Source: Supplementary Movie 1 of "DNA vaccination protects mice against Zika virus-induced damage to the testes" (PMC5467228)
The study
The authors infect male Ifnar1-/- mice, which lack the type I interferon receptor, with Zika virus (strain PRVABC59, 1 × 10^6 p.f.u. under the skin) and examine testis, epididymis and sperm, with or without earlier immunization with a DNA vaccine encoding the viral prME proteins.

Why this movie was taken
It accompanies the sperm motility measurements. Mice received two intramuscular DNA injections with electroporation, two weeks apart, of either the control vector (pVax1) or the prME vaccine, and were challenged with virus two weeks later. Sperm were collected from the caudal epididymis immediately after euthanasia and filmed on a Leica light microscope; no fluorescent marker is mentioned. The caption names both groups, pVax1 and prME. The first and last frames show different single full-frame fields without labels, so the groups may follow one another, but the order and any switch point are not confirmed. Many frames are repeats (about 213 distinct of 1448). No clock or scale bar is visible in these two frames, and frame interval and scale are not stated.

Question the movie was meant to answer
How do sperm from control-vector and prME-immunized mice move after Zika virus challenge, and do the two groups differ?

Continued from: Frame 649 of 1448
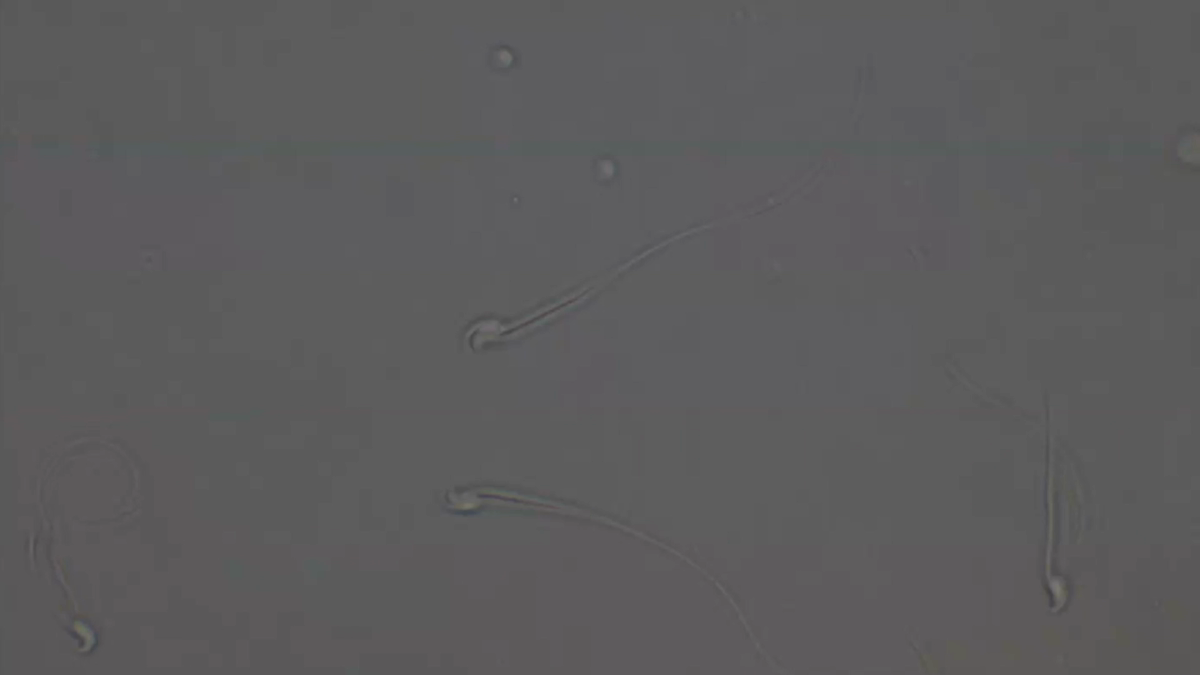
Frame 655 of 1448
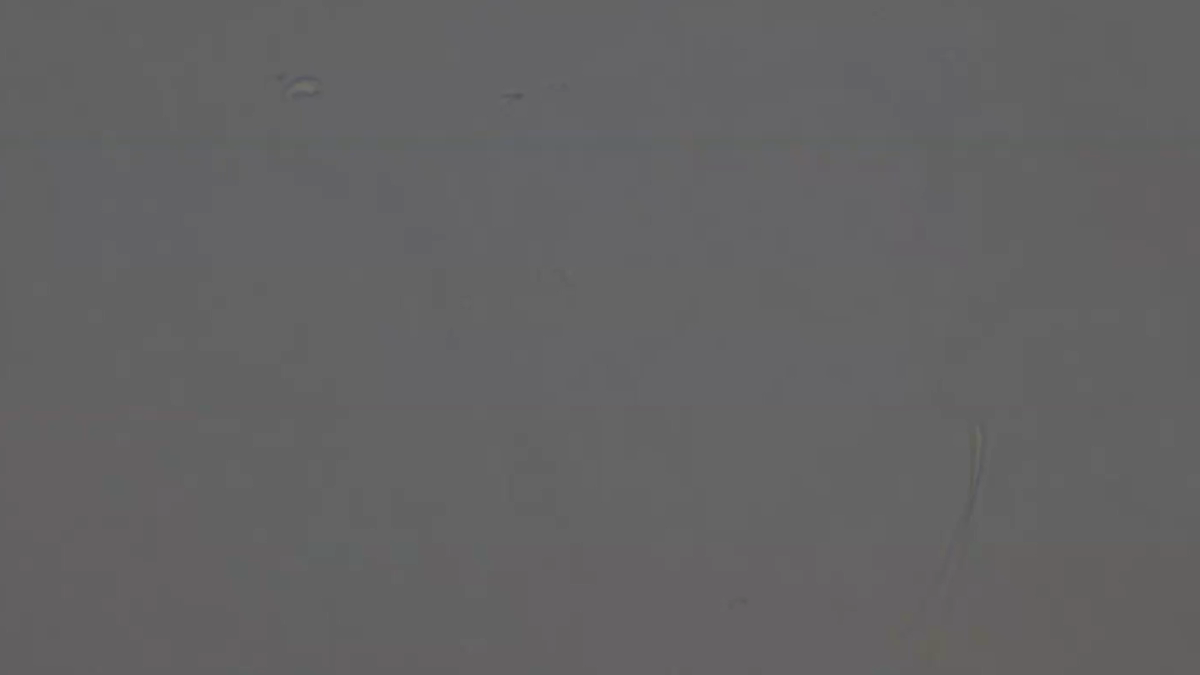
The sperm now in view belong to a different field, because the immotile central pair and the tethered cell vanish together within six frames, along with the free particles. Sperm that held their places for hundreds of frames could not all have swum off, so this is a cut in the movie and not a change in their behaviour. No label is visible yet; this could be the pVax1 group or another prME field.

Only one flagellum is clearly present, low on the right, thick end up, curving gently down and fading out of focus. No hook can be made out at the thick end; the head may be turned edge-on, or missing. A sickle-shaped body in the upper field has the outline and nearly the size of a mouse sperm head but no visible tail. It is probably a detached head, although debris could look similar. Neither can be judged for movement from this single moment.

Other studies report that Zika infection lowers epididymal sperm counts and produces sperm with abnormal heads or tails in immunodeficient mice (PMC9936774), so few and broken cells would fit an unprotected male. Dilution, rough release, focal depth or choice of field could explain them equally well.

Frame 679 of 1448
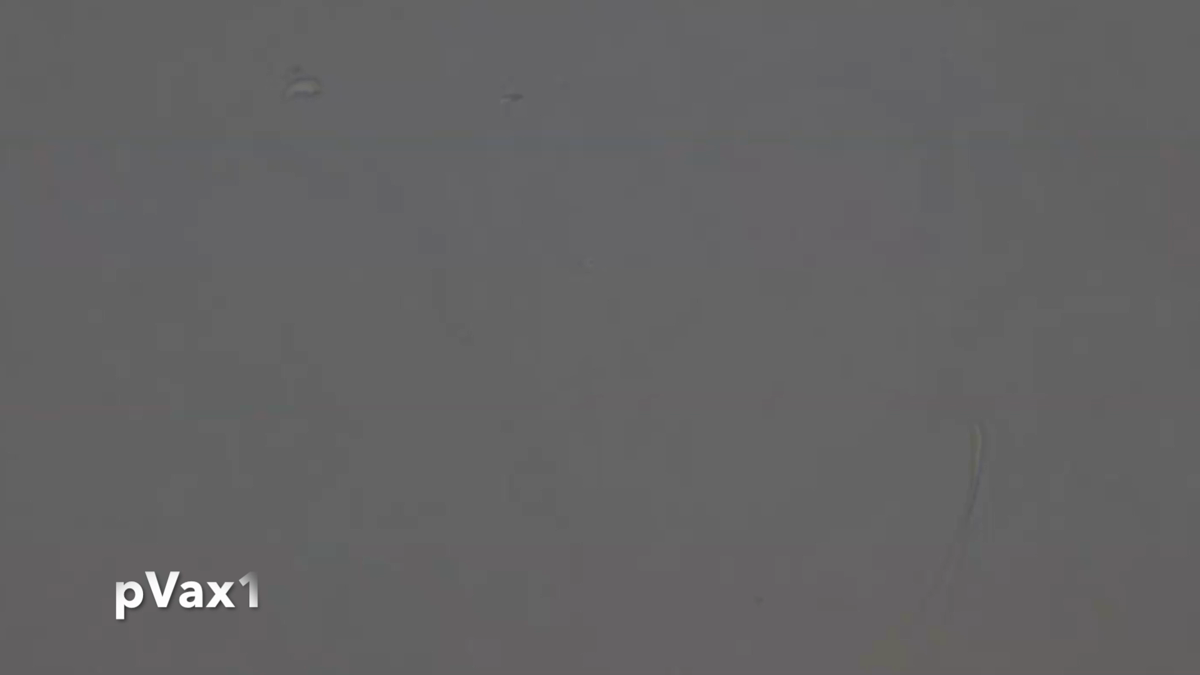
These sperm come from control-vector mice challenged with Zika virus: the caption now reads pVax1, which settles the question I left open at the cut.

The one clear sperm does not beat. Its thick upper end and midpiece hold the same place and gentle curve throughout, while in the prME field motile cells reversed their midpiece bends within about six frames. Tiny particles drift slightly near the lower edge and past the loose head-like body, so time is passing here and the stillness is not just repeated frames. A cell that was only stuck should still flex, as the tethered prME sperm did, so its dynein-driven bending has probably stopped through death, ATP shortage or quiescence. Its distal tail is too faint to exclude a weak beat there. The head-like body also stays put; without an axoneme it could not move itself.

No swimmer crosses this field yet, unlike the earlier traffic. That is the direction expected if infection impairs unprotected sperm, but the prME field also held immotile cells, and one sperm watched briefly cannot show a group difference.

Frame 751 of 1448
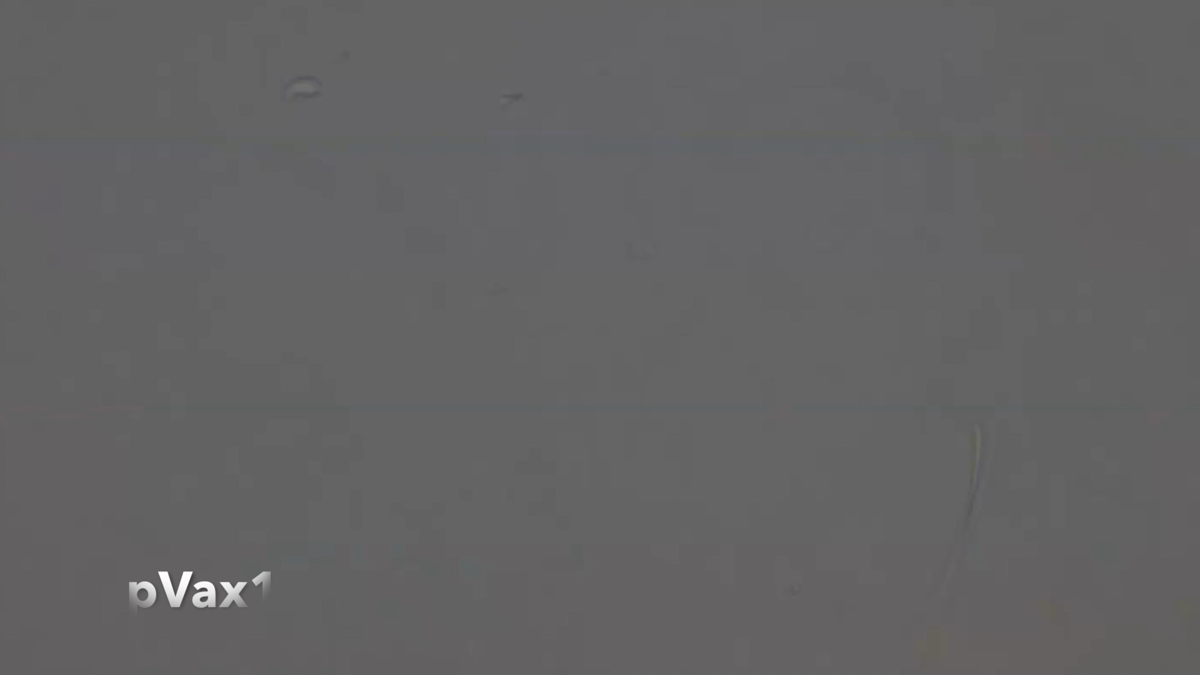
The one clear sperm in this pVax1 field stays motionless, its thick upper end, midpiece and gently curved flagellum unchanged for another 72 frames. Fine particles near it and in the upper field meanwhile creep to the right and slightly upward, so the recording is running and the medium flows slightly. A free, dead cell should drift along with them, so this sperm is probably also stuck to the glass; so is the head-like body, which a speck has now drifted past. Sticking does not explain the missing beat, because the tethered prME sperm kept bowing its midpiece. Its dynein motors therefore probably remain inactive, although the frames cannot tell death from ATP shortage or a quiescent state, and its faint distal tail is still hard to judge.

No swimmer crosses the field, whereas motile prME sperm entered and left over comparable stretches. This strengthens the contrast between the two fields, but with so few pVax1 sperm in view, low cell density could also account for the absence of traffic.

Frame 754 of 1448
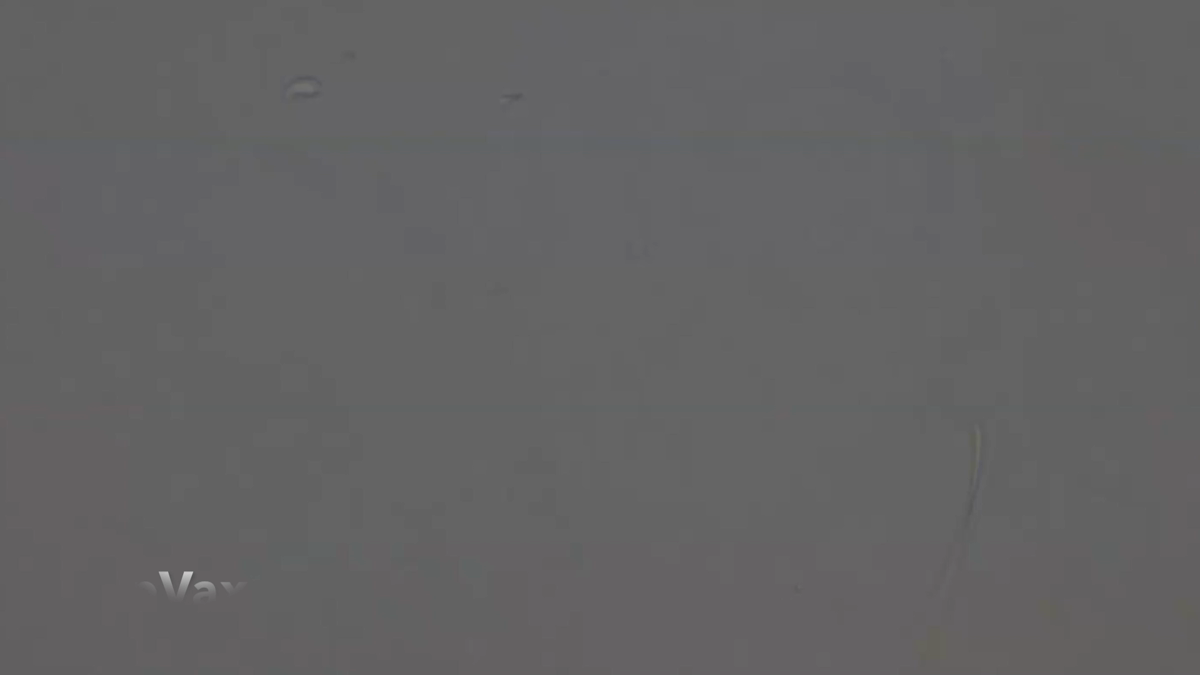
The pVax1 sperm still does not beat: its thick upper end, midpiece and gently curved flagellum look the same across these three frames, and only the caption fades, which marks no change of sample. In the prME field an equally short step was enough for a swimmer to reverse a midpiece bend and yaw its head, so an active axoneme would probably have shown itself here. Fine particles shift by barely anything, too little to prove on their own that this step is not mostly repeated frames, so the longer stillness seen earlier remains the stronger evidence.

No other sperm enters. The step adds no new information on whether this cell is dead, short of ATP or quiescent, or on whether the pVax1 group as a whole differs from the prME group.

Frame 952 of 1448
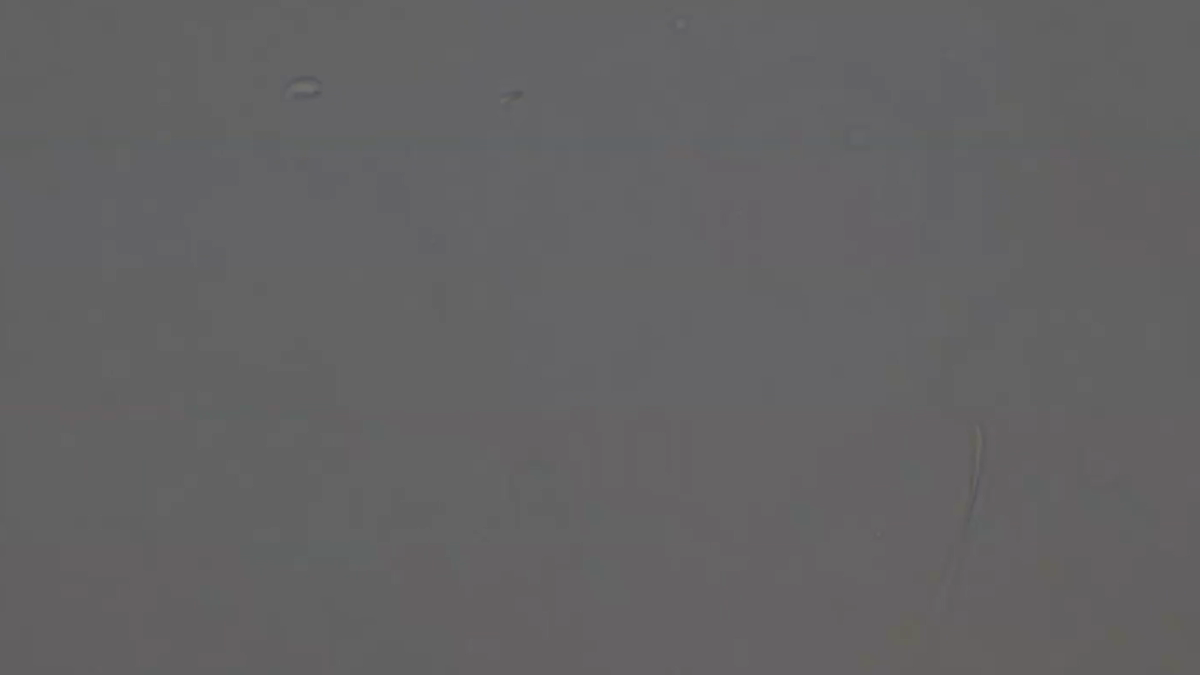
The pVax1 sperm remains immotile for a further 198 frames, its thick upper end, midpiece and gently curved flagellum keeping the same place and shape. A speck near the upper edge creeps steadily to the right over the later part of this stretch, so time is passing and the medium still flows slightly. The cell's failure to drift supports attachment to the glass, and its failure to flex supports an inactive axoneme. So long a stillness makes a brief pause between beats less likely, but it cannot separate death from ATP shortage or sustained quiescence.

No swimmer crosses the field in this stretch, whereas a somewhat shorter stretch of the prME field ended with four newcomers and the circler in view. Swimmers there took many frames to cross, so one would hardly have passed unseen here. The contrast fits fewer motile sperm in the unprotected male, yet low sperm density alone could still explain it, and one cell gives no motile fraction.

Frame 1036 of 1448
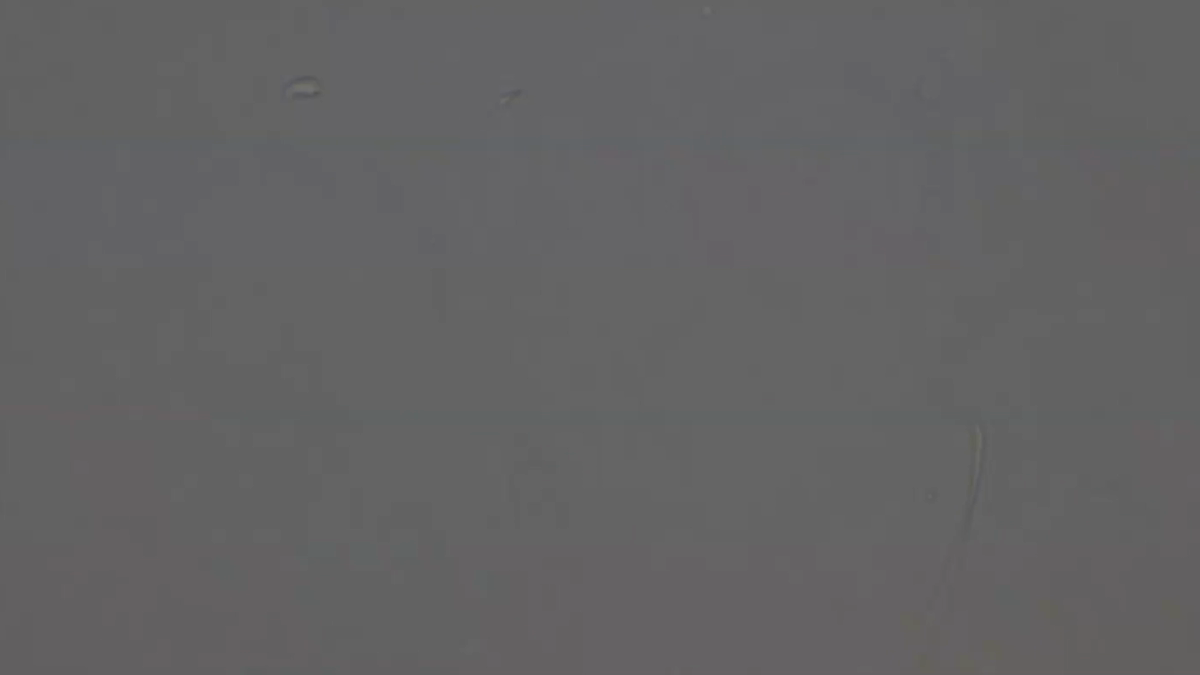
The pVax1 sperm remains immotile for another 84 frames: its thick upper end, midpiece and gently curved flagellum hold the same place and shape. Meanwhile, the speck near the upper edge and a fine particle close to the sperm both drift right and upward, the latter moving farther and nearing the midpiece. This slow, shared direction fits weak flow, and it shows that the medium beside this cell is moving while the cell resists it, which strengthens the case for attachment to the glass.

The nearby particle also advances without any visible back-and-forth. A strongly beating flagellum would probably stir the fluid around it, so this weakly argues against a vigorous beat hidden in the faint distal tail, though not against a slight twitch.

No swimmer appears. Dynein-driven bending still seems absent, but death, ATP shortage and quiescence remain indistinguishable, and a single cell cannot represent the group.

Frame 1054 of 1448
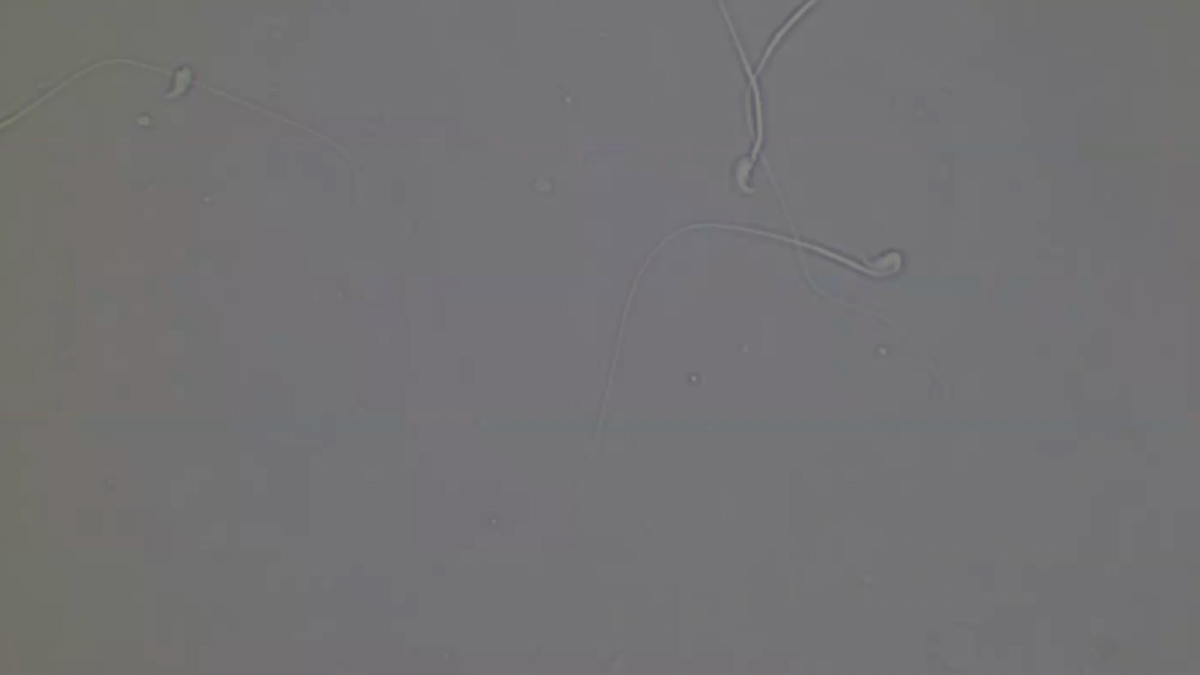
The sperm in view now belong to a new field: the motionless pVax1 sperm held its shape until the last few frames, then it and the surrounding particles vanished together, so this is a cut. No caption is visible yet, so the group is unknown.

Four flagella lie here, several overlapping. One hooked head sits at the end of a smoothly arched flagellum. Another points down at the end of a thick midpiece, which a thinner tail from a sperm beyond the upper edge crosses. Both of these cells have head, midpiece and tail joined, which argues against gross loss of structure in them, but a single posture cannot show whether dynein is bending the axonemes.

The head at upper left may have lost its tail. The flagellum passing it is thicker toward the field's edge and thins beyond the head, as if it belongs to a sperm whose own head is out of view. With the probable loose head in the previous field, this raises the chance of weak necks in these samples. Breakage there could come from faulty formation or from handling, and overlap could still mimic it.

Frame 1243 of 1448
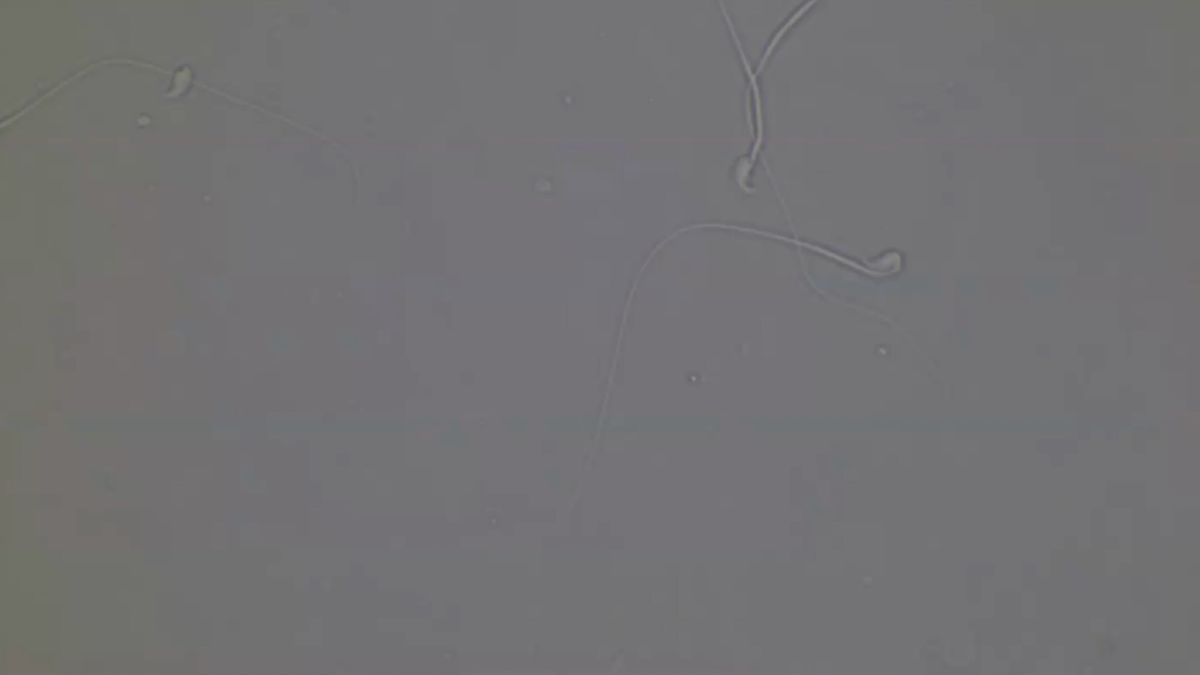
None of the sperm in this unlabelled field beats or swims during these 189 frames. Both clear hooked heads, the crossed flagella and the arched tail keep their positions and shapes. The arched flagellum can be followed well past its midpiece into the principal piece without any shift in its bend, so a hidden distal beat is less likely here than in the faint-tailed pVax1 sperm. Its curve is a fixed posture, probably an axoneme whose dynein motors have stopped through death, ATP shortage or quiescence.

The nearby particles also stay put, unlike those drifting past the pVax1 sperm. They may have settled in still fluid, but repeated frames could also contribute, so this stillness is weaker evidence of immotility.

No swimmer appears, in contrast with the prME traffic. The field follows pVax1 and probably belongs to it, but this is unconfirmed. The upper-left head stays beside the passing flagellum, leaving possible neck breakage unresolved.

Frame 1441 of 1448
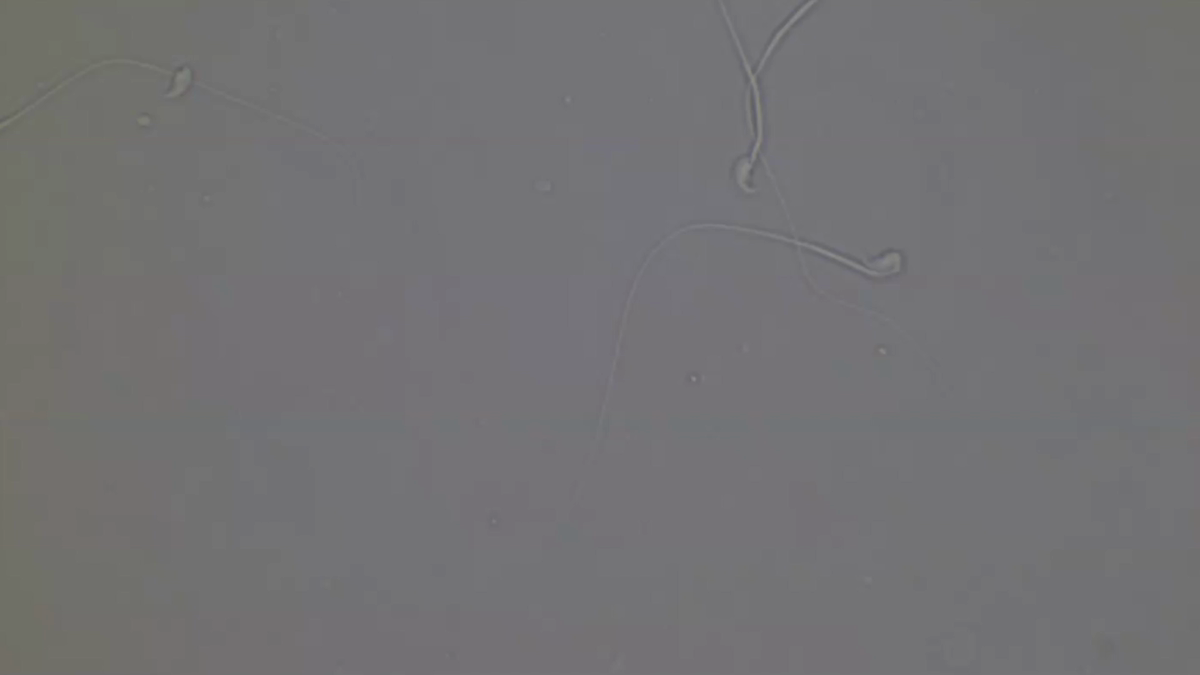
The sperm in this unlabelled field stay motionless for another 198 frames, with no change in any head or flagellum. Even the thin distal tail that runs past the downward-pointing head and under the arched flagellum keeps its bend, so no wave is visible in this cell's principal piece either. Nearby particles also hold their positions, so still fluid or repeated frames remain possible, and this stretch adds little to the case for stopped axonemes. The upper-left head still lies against the passing flagellum, leaving neck breakage unresolved.

Across the movie, the prME field held many swimmers alongside a few immotile or tethered cells, whereas the labelled pVax1 sperm and these probable pVax1 cells never visibly beat. That fits vaccination preserving motility after Zika challenge. The movie does not show whether infection damaged sperm formation, epididymal maturation or survival, and a few selected fields, without an uninfected control, cannot give motile fractions.

